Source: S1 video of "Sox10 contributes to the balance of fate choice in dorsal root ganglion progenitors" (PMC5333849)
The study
The authors ask how neural crest-derived DRG progenitors in zebrafish embryos come to form sensory neurons or glia, and what the transcription factor Sox10 and Delta-Notch signalling do in this, using sox10 mutants, inhibitors and reporter lines.

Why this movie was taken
It is the wild-type reference for a matching time-lapse of a sox10 mutant. A living, anaesthetised embryo carries two transgenes: sox10:GFP (cytoplasmic green; early neural crest cells including the nascent DRG, later kept only in glia) and neurog1:nRFP (nuclear red; reports neurog1 activity in neuronal precursors, including DRG sensory neurons). One view of about four segments of trunk, shown as a 3D confocal volume in a gridded box; in the paper's images dorsal is up and anterior left unless stated. Imaging starts at about 36 h post-fertilisation, one frame every 30 min; the printed clock (h:min) runs from 00:00 to 20:30. No scale is stated. An arrow, where present, marks a cell the authors call a DRG sensory neuron.

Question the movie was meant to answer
Do green-labelled cells switch on the red reporter during this period and, if so, when, where and how many?

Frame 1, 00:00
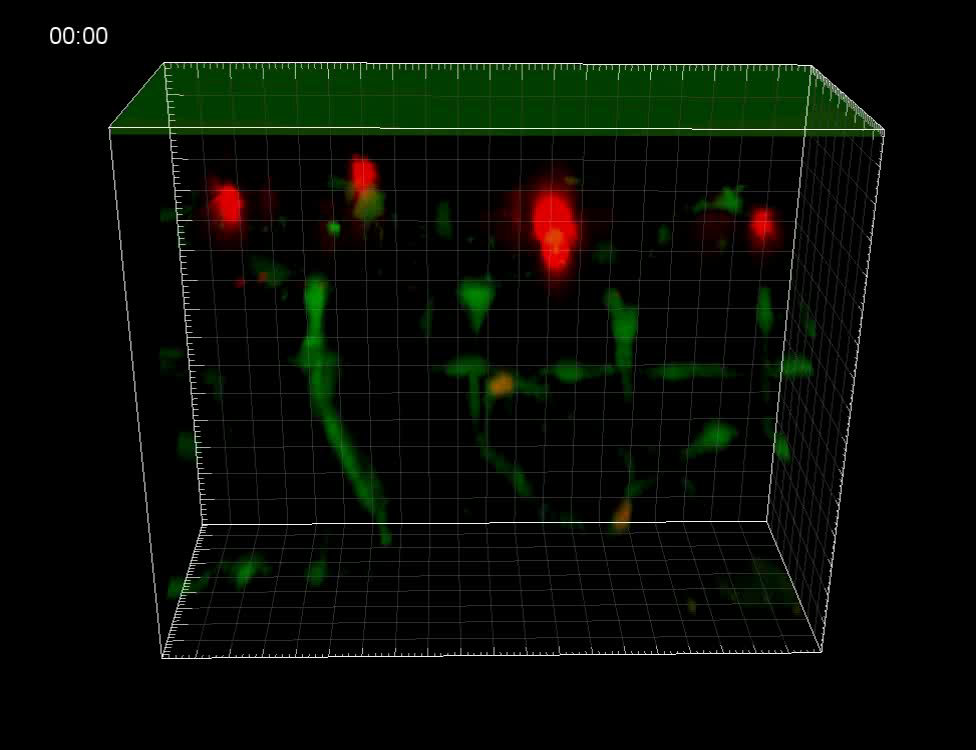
The embryo's trunk is shown as neural crest cells stop migrating and begin building one sensory ganglion per segment on each side of the spinal cord. Crest cells travel ventrally between neural tube and somite. Some settle beside the cord as DRG progenitors, while others follow motor axons and become Schwann cells. In other work, Neurogenin1 drives DRG neuron formation, and Delta-Notch signalling restrains neighbouring cells from the same fate. Here sox10:GFP marks the crest-derived cells and neurog1:nRFP should light the nucleus of any that enters the neuronal programme, giving a wild-type baseline for the sox10 mutant.

At about 36 h, the progenitors appear to be in place but not yet clearly neuronal. Four segmentally spaced GFP-positive cells or small groups lie at the probable DRG level, one a compact wedge, and none has a distinct nRFP-filled nucleus. Below them, elongated GFP-positive cells form ventral streams, probably nascent glia along motor nerves; the lengthwise chain crossing them is probably lateral line nerve glia.

The intense nRFP nuclei lie more dorsally, probably in Rohon-Beard sensory neurons of the spinal cord, so they should not be counted as DRG neurons. Two ventral spots carry both signals, but pigment-cell autofluorescence could explain them.

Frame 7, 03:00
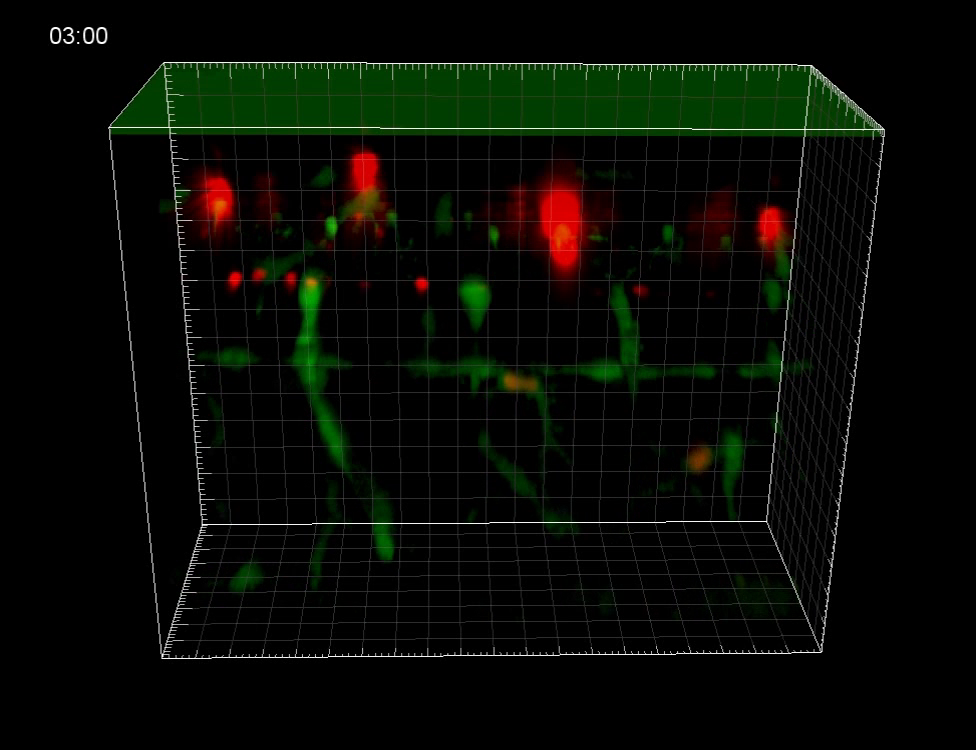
The DRG progenitors remain largely GFP-only, while a separate set of cells shows increasing nRFP. Two faint nRFP spots were already present anteriorly at the start; from about 00:30 others emerge, and all brighten gradually in a row level with the dorsal tips of the progenitors. This suggests accumulating reporter, which lags behind neurog1 transcription. Most spots lie between the GFP-positive groups, so they are probably ventral spinal cord neurons. In the third segment, a spot first touching the progenitor's tip ends up beside it, favouring a different cell. Only the anteriormost group keeps an overlapping spot at its tip, visible from about 00:30; because it appears together with the row and at its level, it could be a progenitor starting neurogenesis or a cord cell at another depth. The compact wedge keeps its shape without clear nRFP.

Some GFP-positive cells are still moving: in the last segment, a dorsal one extends past the nRFP nucleus and descends toward the DRG level. In other work no crest cells join the DRG after about 32 h (PMC3438120), so it may be a late pigment or glial precursor rather than a new DRG progenitor. The lower dual-signal cell travels dorsally and posteriorly, fitting a motile pigment precursor better than a settled DRG neuron.

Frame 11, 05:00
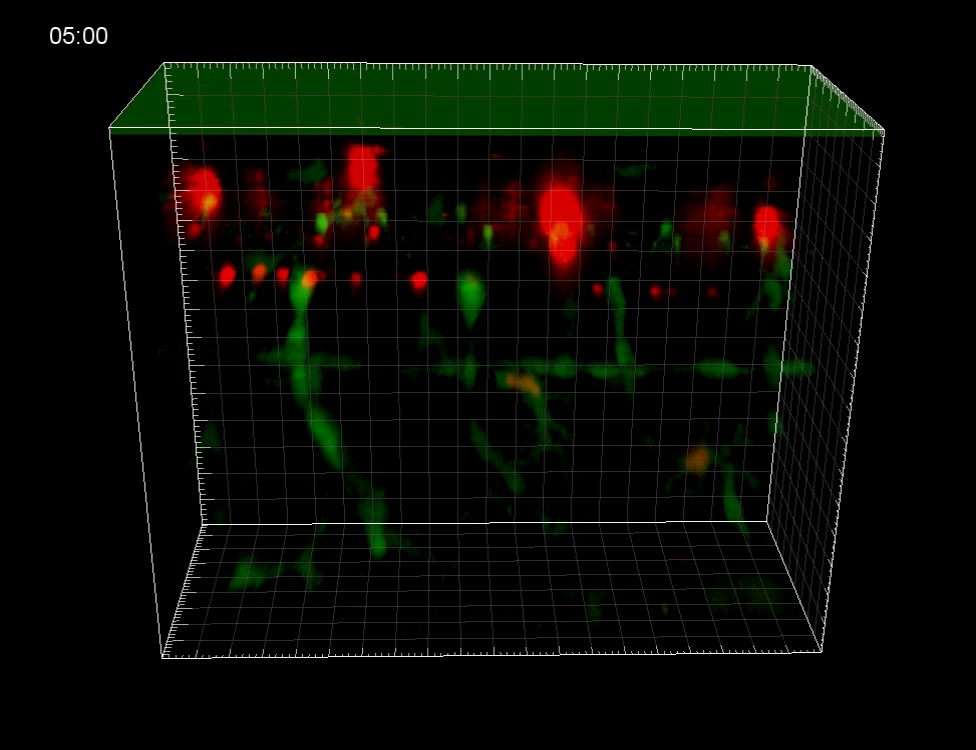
The anteriormost progenitor group now gives the best candidate for a GFP-positive cell entering the neuronal programme. The nRFP spot at its dorsal tip brightens steadily from 03:00 to 05:00 and becomes a distinct, nucleus-like body, as expected if reporter accumulates in one differentiating cell. It is not settled: the spot shares the level and timing of the neighbouring row and shifts toward the tip's posterior edge, so a cord neuron at another depth remains possible.

The row itself extends and brightens. Spots around the first group are strong, while those flanking the third are small and only now clear, probably reflecting anterior-to-posterior maturation of cord neurons. The compact wedge is still essentially GFP-only, so the groups are not changing together.

Just anterior to the first group, a GFP-positive cell withdraws its long process and becomes compact over a row spot, making a second, weaker overlap. The lower dual-signal cell has nearly stopped, so motility no longer helps identify it.

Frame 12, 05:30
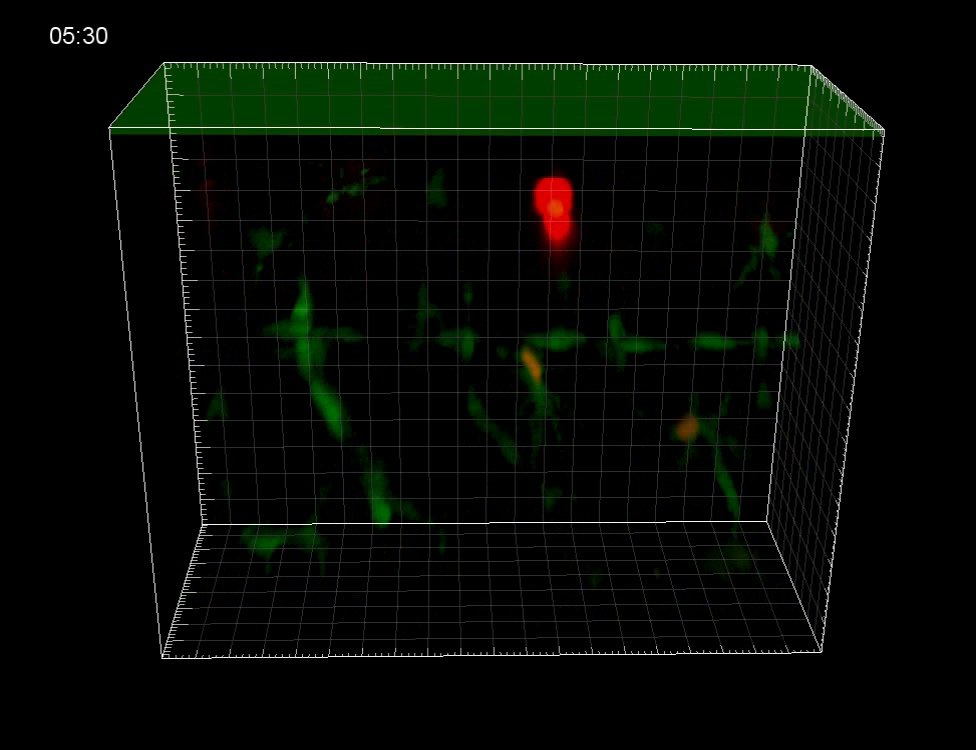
The DRG progenitors and spinal cord neurons have most likely not died or switched off neurog1. The whole nRFP row, most large dorsal nuclei and the compact wedge vanish together within 30 minutes, while the remaining tissue sits more dorsally. Stable reporter protein in different cell types would not clear this fast, so the embryo has probably moved and its deeper, medial planes are no longer imaged.

The loss acts as a depth test. The probable lateral line glia and ventral streams persist, as expected for more lateral cells. The first group loses its rounded top and nRFP spot together, compatible with, but not proof of, one neurogenic progenitor. Just anterior, the GFP-positive cell persists without nRFP, so that weaker overlap was probably two cells at different depths. Both ventral dual-signal cells remain, favouring superficial pigment cells; the upper one has turned to lie along its stream. New nRFP in DRG cells cannot be judged here.

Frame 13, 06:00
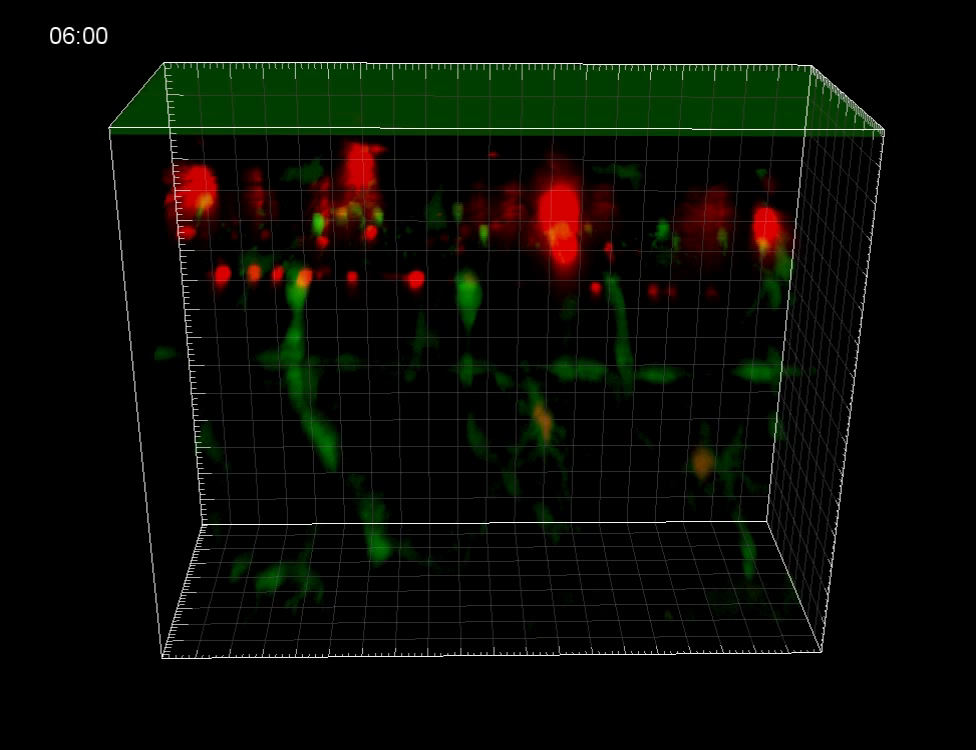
The nRFP-expressing neurons are intact. The spinal cord row, the large dorsal nuclei and the compact DRG wedge all reappear within 30 minutes as the trunk settles more ventrally. Reporter synthesis could not refill so many nuclei at once, so their return confirms that the 05:30 loss came from embryo movement.

In the first group, nRFP again fills a rounded body within the GFP-positive dorsal tip. Its return to the same position after this displacement strengthens the case for one progenitor entering neurogenesis, although a closely apposed cord neuron could move with it. Just anterior, the weaker overlap has also returned, so co-alignment alone is not proof.

The compact wedge carries a faint nRFP tint at its dorsal end, which has been building slowly since about 02:00. This could be the earliest reporter in a second DRG progenitor, but it sits exactly at the level of the cord row, so a dim row neuron seen through the wedge is at least as likely; a signal in the wedge's body, below the row, would favour a progenitor. The third group remains GFP-only. The row is still stronger anteriorly, consistent with staggered maturation.

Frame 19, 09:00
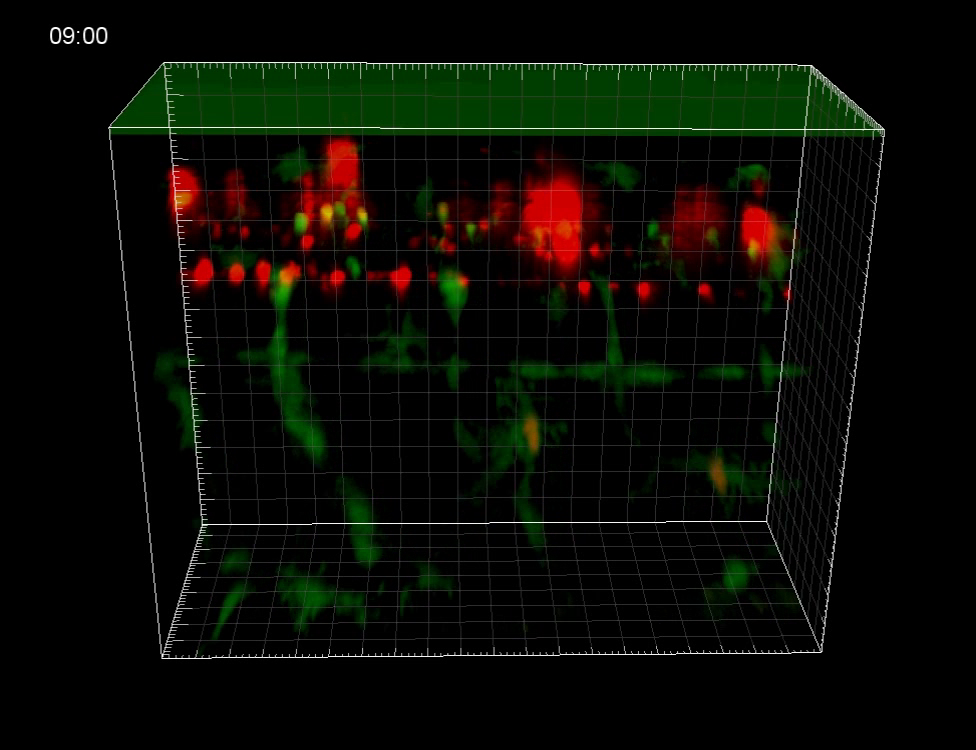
The second ganglion's nRFP is behaving more like a neighbouring cord neuron than a second progenitor. The tint seen over the wedge's dorsal end brightens to a small bright spot by 09:00, but it stays at the level of the cord row and shifts from the wedge's midline to its posterior edge, while the GFP-filled body below it remains free of nRFP. The first group keeps its nRFP-filled tip throughout with little change, and its ventral stream stays GFP-only, as expected if one cell becomes a neuron and the others remain glial; this tip also lies at the row's level, so the depth question is open. The slender third group still lacks nRFP.

The cord row brightens posteriorly, supporting staggered maturation. A compact GFP-only cell appears from about 07:00–07:30 just dorsal to the row, between the first group and the wedge. It could be an oligodendrocyte precursor, since sox10 reporters mark those elsewhere (PMC9207214), or a migrating crest cell.

Along the probable lateral line nerve, posterior glia elongate into a thinner, more continuous chain. The lower dual-signal cell changes from round to elongated, with branching GFP around it, favouring a pigment precursor.

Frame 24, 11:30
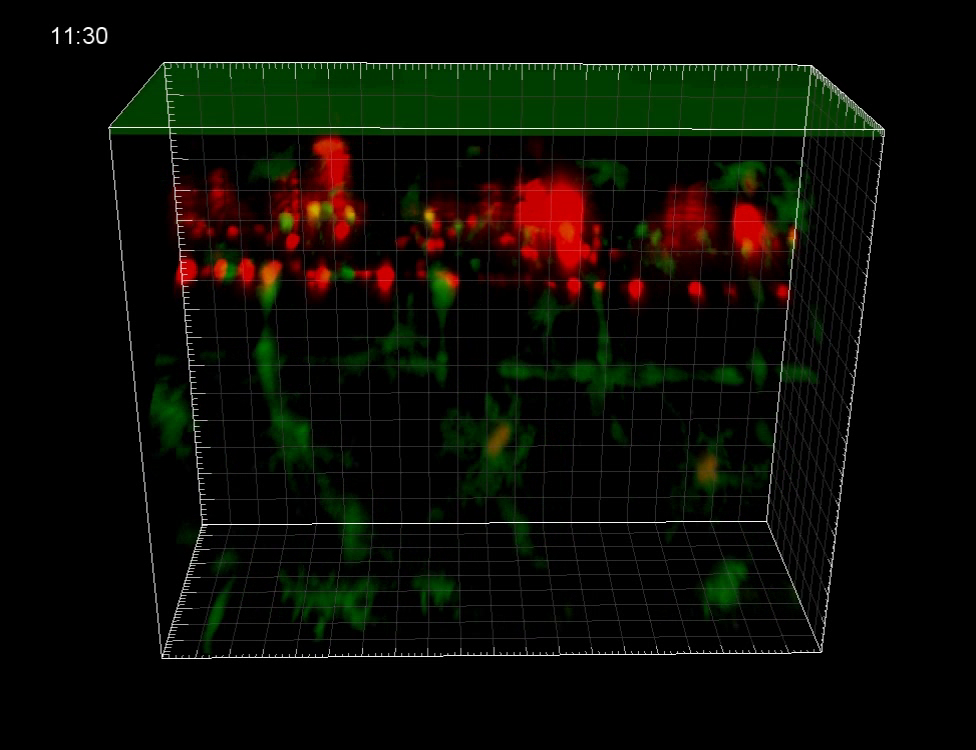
The row of cord neurons keeps accumulating neurogenic reporter, while the DRG shows no new clear switch. At the wedge, the brightest nRFP resolves as a nucleus at its posterior edge, level with the row; a weaker patch lies across the wedge's dorsal top, but the GFP-filled body below the row stays free of nRFP. Both signals are therefore probably cord neurons beside or behind this ganglion. The first group keeps its nRFP-filled tip while the GFP bridge to its ventral stream thins almost to a gap, as if the compact ganglion and nerve-associated glia were separating. The third group's slender tip overlaps a small nRFP spot from about 09:30: a possible late starter, or a cord nucleus behind it.

The compact GFP-only cell between the first two groups settles into the row, and by 11:30 another appears among row nuclei anterior to the first group. Neither gains clear nRFP, so these could be oligodendrocyte-lineage cells.

The upper dual-signal cell spreads from elongated to stellate by about 10:30, with GFP branches around its bright centre. This strongly favours a pigment cell, probably a xanthophore, over a sensory neuron.

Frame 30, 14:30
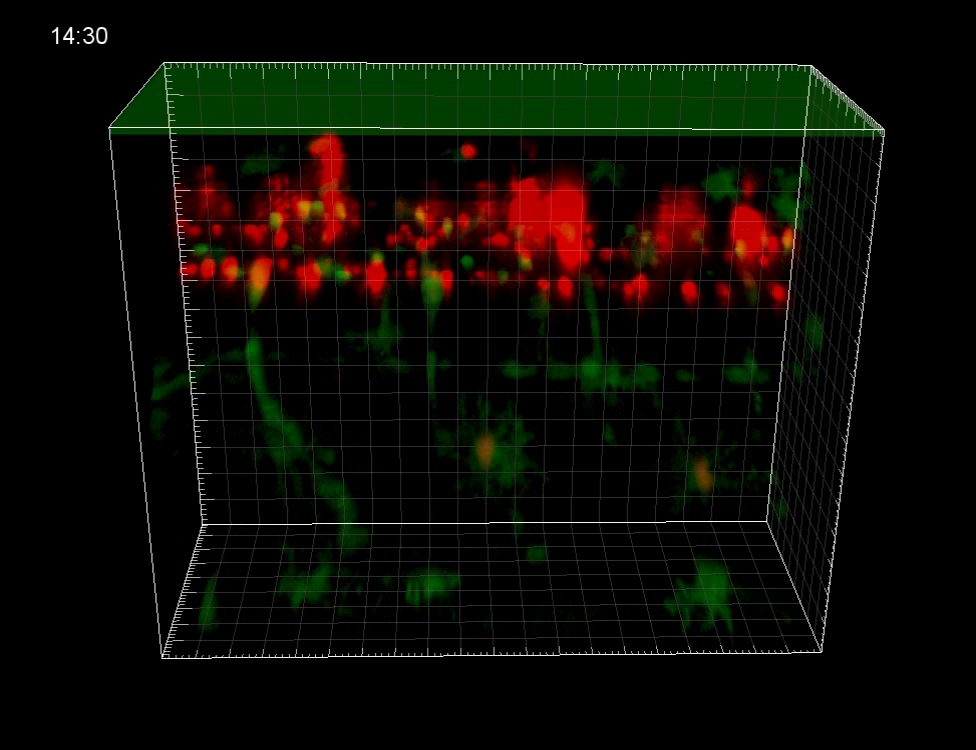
Two posterior ganglia now show the first hints of a neurogenic switch. In the wedge, faint nRFP appears from about 14:00 inside the GFP-filled body, below the cord row, and is just resolvable by 14:30 (about 50.5 h post-fertilisation). It is distinct from the bright nucleus at the wedge's posterior edge, which is probably a cord neuron. In the fourth, posteriormost group, nRFP appears over the same hours in the dorsal half of the slender GFP-positive cell. That could be a progenitor switching on neurog1, or a cord neuron behind it, since the signal lies slightly dorsal to the row. The third group's small spot moves clear of the GFP-positive tip by about 13:00, so it was probably a neighbour.

The first group's nRFP fills nearly the whole rounded body above its ventral GFP taper and the GFP-only nerve glia. This fits a neuron, but adjacent row nuclei swell similarly, and GFP also fades in the wedge, so neither change identifies the cell.

The wedge keeps a thin ventral strand and, from about 13:00, gains GFP extending dorsally past the row. The compact GFP-positive cell anterior to the first group leaves the row dorsally, fitting a motile oligodendrocyte precursor. A new nRFP spot far dorsally around 12:00 lies outside the DRG level.

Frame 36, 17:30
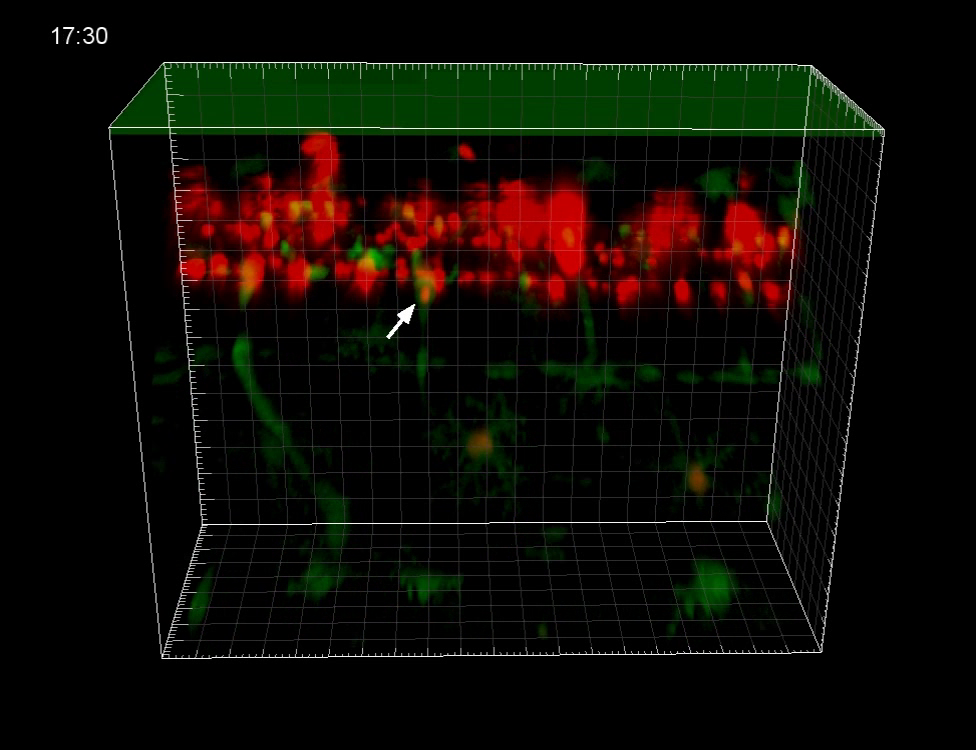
A progenitor in the second DRG (the wedge) is switching on the neurogenic reporter while still GFP-positive, the clearest such transition so far. The faint nRFP inside its GFP-filled body becomes a separate spot by 15:30 (about 51.5 h post-fertilisation), is arrowed from 16:00 and forms a compact, nucleus-like body by 17:30, roughly four times brighter than at 14:30. It lies below the cord row and inside surrounding GFP, as expected for a labelled nucleus in a GFP-filled cell. The ventral pigment-like cells stay constant, so this is real reporter accumulation, and neurog1 transcription probably began earlier. The probable cord neuron at the wedge's posterior edge remains beside it.

The fourth group follows almost in step: its nRFP becomes an elongated body aligned with the GFP-positive cell and filling its dorsal half, above a GFP-only end. This is a second plausible switch, although it lies slightly dorsal to the cord row, so a cord neuron in line with it is not excluded.

The first group keeps its nRFP-rich body above GFP-only nerve glia, and the third still gains no clear nRFP, so ganglia are not all synchronous. Between the first two groups, GFP-bright cells gather and extend short processes after 16:30, probably oligodendrocyte precursors.

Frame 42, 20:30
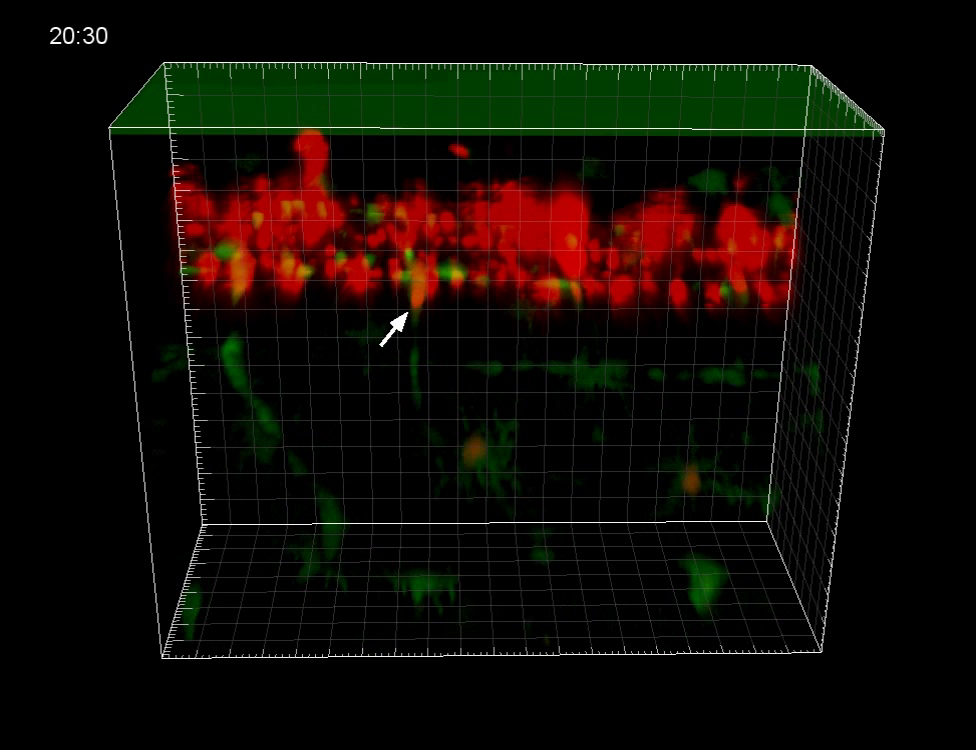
The second DRG's progenitor is consolidating its neuronal programme. Its arrowed nRFP spot grows into an elongated, nucleus-like body that dominates the ventral wedge by 20:30 (about 56.5 h post-fertilisation), while GFP persists above it and in a thin strand below. Reporter is probably accumulating faster than inherited sox10:GFP is lost, so the cell carries both markers during the transition.

The fourth group keeps its elongated nRFP body over a GFP-positive ventral end, supporting a lasting change rather than a passing overlap, although crowding by cord neurons grows. The first group keeps its mixed nRFP/GFP body. The third gains no convincing nRFP, and its ventral GFP strand, which had been fading for hours, is gone by about 18:30, perhaps through rearrangement, lost expression or a shift in depth. The wild-type baseline is thus one clearly observed switch, plus plausible ones in the fourth and first groups. Few neurons per ganglion would fit Delta-Notch restraint, which this movie does not test.

GFP-bright cells keep moving through the cord: one nears the wedge around 18:00–18:30, a bright one lies just posterior from 19:00, and another arrives above the first group by 20:30. Their motility favours oligodendrocyte precursors over settled DRG cells.

